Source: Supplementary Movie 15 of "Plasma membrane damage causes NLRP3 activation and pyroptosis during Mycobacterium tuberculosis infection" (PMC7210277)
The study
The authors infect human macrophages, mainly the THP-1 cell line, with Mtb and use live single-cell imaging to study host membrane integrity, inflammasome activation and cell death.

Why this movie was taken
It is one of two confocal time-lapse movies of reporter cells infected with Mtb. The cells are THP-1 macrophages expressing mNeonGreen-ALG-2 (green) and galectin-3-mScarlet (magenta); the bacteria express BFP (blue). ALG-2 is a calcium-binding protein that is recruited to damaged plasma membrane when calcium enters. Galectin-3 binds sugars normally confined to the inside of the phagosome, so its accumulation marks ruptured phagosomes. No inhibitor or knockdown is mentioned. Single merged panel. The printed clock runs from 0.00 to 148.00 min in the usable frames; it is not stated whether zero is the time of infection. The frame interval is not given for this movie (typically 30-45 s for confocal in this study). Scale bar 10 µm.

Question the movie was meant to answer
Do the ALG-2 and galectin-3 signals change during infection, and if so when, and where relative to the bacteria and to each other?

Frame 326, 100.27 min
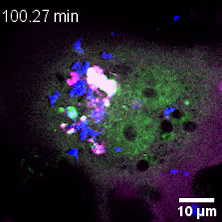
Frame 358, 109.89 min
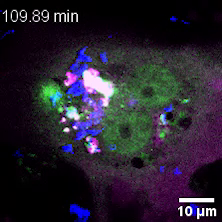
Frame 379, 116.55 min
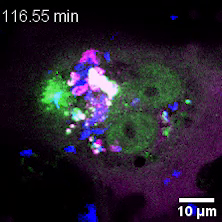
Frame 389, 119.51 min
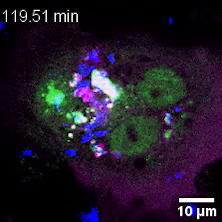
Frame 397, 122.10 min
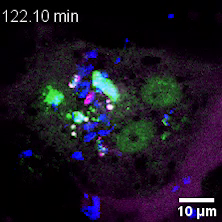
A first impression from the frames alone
Large, sustained, margin-biased ALG-2 response around bacteria that show no galectin-3 coat. Seen: bacteria bare at 108.8 min gain an ALG-2 haze from 109.2 min that lies mostly on their outer side, grows to about 9 µm with a specked fringe, and holds until 118.8 min. No galectin-3 coat forms although other compartments are still acquiring galectin-3. Earlier ALG-2 flares faded in minutes. Inference: bacteria contacting plasma membrane probably admit calcium continuously. Galectin-3 rupture is therefore not required for strong ALG-2 recruitment, and this lesion appears not to reseal.

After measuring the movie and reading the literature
Membrane-damage flare on bacteria with no phagosome-rupture coat
About ten minutes before this infected macrophage lost its contents, a large membrane-damage signal appeared near its edge around bacteria that had no phagosome-rupture coat, a kind of event the paper already shows and counts as about half of all cases.

What cannot be tested comes first: this movie has no membrane label, calcium dye, impermeant dye, z-stack or mutant, so membrane identity, calcium entry and resealing are inferred. The evidence below is one event in one cell, plus comparison movies.

A small group of bacteria sits uncoated near the cell edge until 108.8 min. At the next time point ALG-2 surrounds it: green on the bacteria goes from 46 to 112 and then above 210 within about three minutes, while galectin-3 stays at baseline. The signal starts mostly on the outer side (74%), then becomes even left to right and about 12 um across. The bacteria do not shift across the onset.

The first description needs three corrections. The outward bias is brief. No full galectin-3 coat forms, but weak red builds up later. In Movie 14 a similar clipped-green patch shows median red of 49-75 from presumed cross-talk, against 80-91 here, so most of the haze can be cross-talk, while a brighter bar on one edge remains unresolved. And lasting ALG-2 is not special: the large cluster in this cell carries it from 43 min to the end, though a flare near 90 min vanished within minutes.

The best reading is plasma-membrane damage and repair at a bacterial contact, without earlier phagosome rupture. ALG-2 came before galectin-3 in two of two marginal events measured, here and in Movie 14. Continuous calcium entry is not supported: in Movie 17 calcium declines while ALG-2 stays. Failed resealing is undecided. A Movie 14 patch lasted about 40 min and resolved, and another cell held ALG-2 over 50 min and kept its cytosol; but in Movie 19 propidium iodide kept entering under a lasting patch, and this cell began to lose its contents ten minutes after onset. The cause of that lysis is not established.

The source paper already states the main point: ALG-2 near Mtb with and without prior galectin-3, about half each, citing this movie and Movie 14. Fig. 6a prints Movie 14's marginal case as independent and uses this very cell for the other class. Fig. 7 ties ALG-2 events to inflammasome activation; Supplementary Fig. 6 shows ALG-2 on bacteria at the edge of primary macrophages; the review file discusses galectin-3 after ALG-2.

What remains is patch size and duration. I looked for drawdown of free ALG-2 as a mark of this lesion, but the earlier, non-lethal event showed it too. Low interest.

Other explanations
(a) ALG-2 on a phagosome or endolysosome without galectin-3 exposure, about 15%. For: no membrane marker; ESCRT acts on mycobacterial vacuoles (abstracts). Against: a 12 um patch much wider than the bacteria. (b) A weak or partial galectin-3 coat forms later on the same bacteria, about 35%, compatible with the main explanation. For: red bar on one edge, above the Movie 14 cross-talk control. Against: green here is clipped so its true height, and its cross-talk, may be larger; the paper reports substantial cross-excitation, stated for TIRF/widefield. (c) Early part of the cell's own lysis (gasdermin), about 10%, untested without an ASC marker. For: whole-cell loss 10 min later. Against: confined to bacteria; cytosolic galectin-3 kept until about 119 min; MCC950 and KCl left ALG-2 event number constant in the paper. (d) Image artefact, about 2%.

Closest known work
PMC7210277 (opened; source, nearest): same cell, reporters and conclusion; what is left is only the size and duration of this one patch. PMC6282207 (opened, passages): ESCRT-III and GAL3 on Mtb phagosomes, not plasma membrane; no ALG-2 passage returned. PMC8755444 (opened, passages): ALG-2/ALIX/ESCRT-III after calcium entry at Candida contact sites on epithelial plasma membrane; same repair logic, different pathogen and cell. PMC13762749 (abstract only): large C. elegans wounds give persistent ESCRT-III assemblies, small ones transient foci. PMC6329560 (abstract only): ESX-1-dependent ESCRT at the M. marinum vacuole. PMC5319838 (abstract only): Mtb aggregates and macrophage death.

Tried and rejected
First mask was off-centre and overlapped a neighbouring group; replaced. A 14-pixel region truncated the patch area; widened in a check. Within-movie cross-talk tests gave no clean coefficient; Movie 14 was then used as a control. Cytosolic ALG-2 drawdown as a special feature of this event: rejected, since the 43-min event shows it too. Movie 20 as a galectin-3-independent repeat: not accepted; at a fixed point red was about cytosolic (109-135 against 114) as green rose from 74 min, but reached 219 earlier and the bacteria move. Movie 14's right-hand cell as an independent event: not accepted, since magenta was present there before ALG-2. Green area counts in Movies 19 and 20 include background. A search for extracellular Mtb aggregates killing macrophages returned no directly matching open paper.

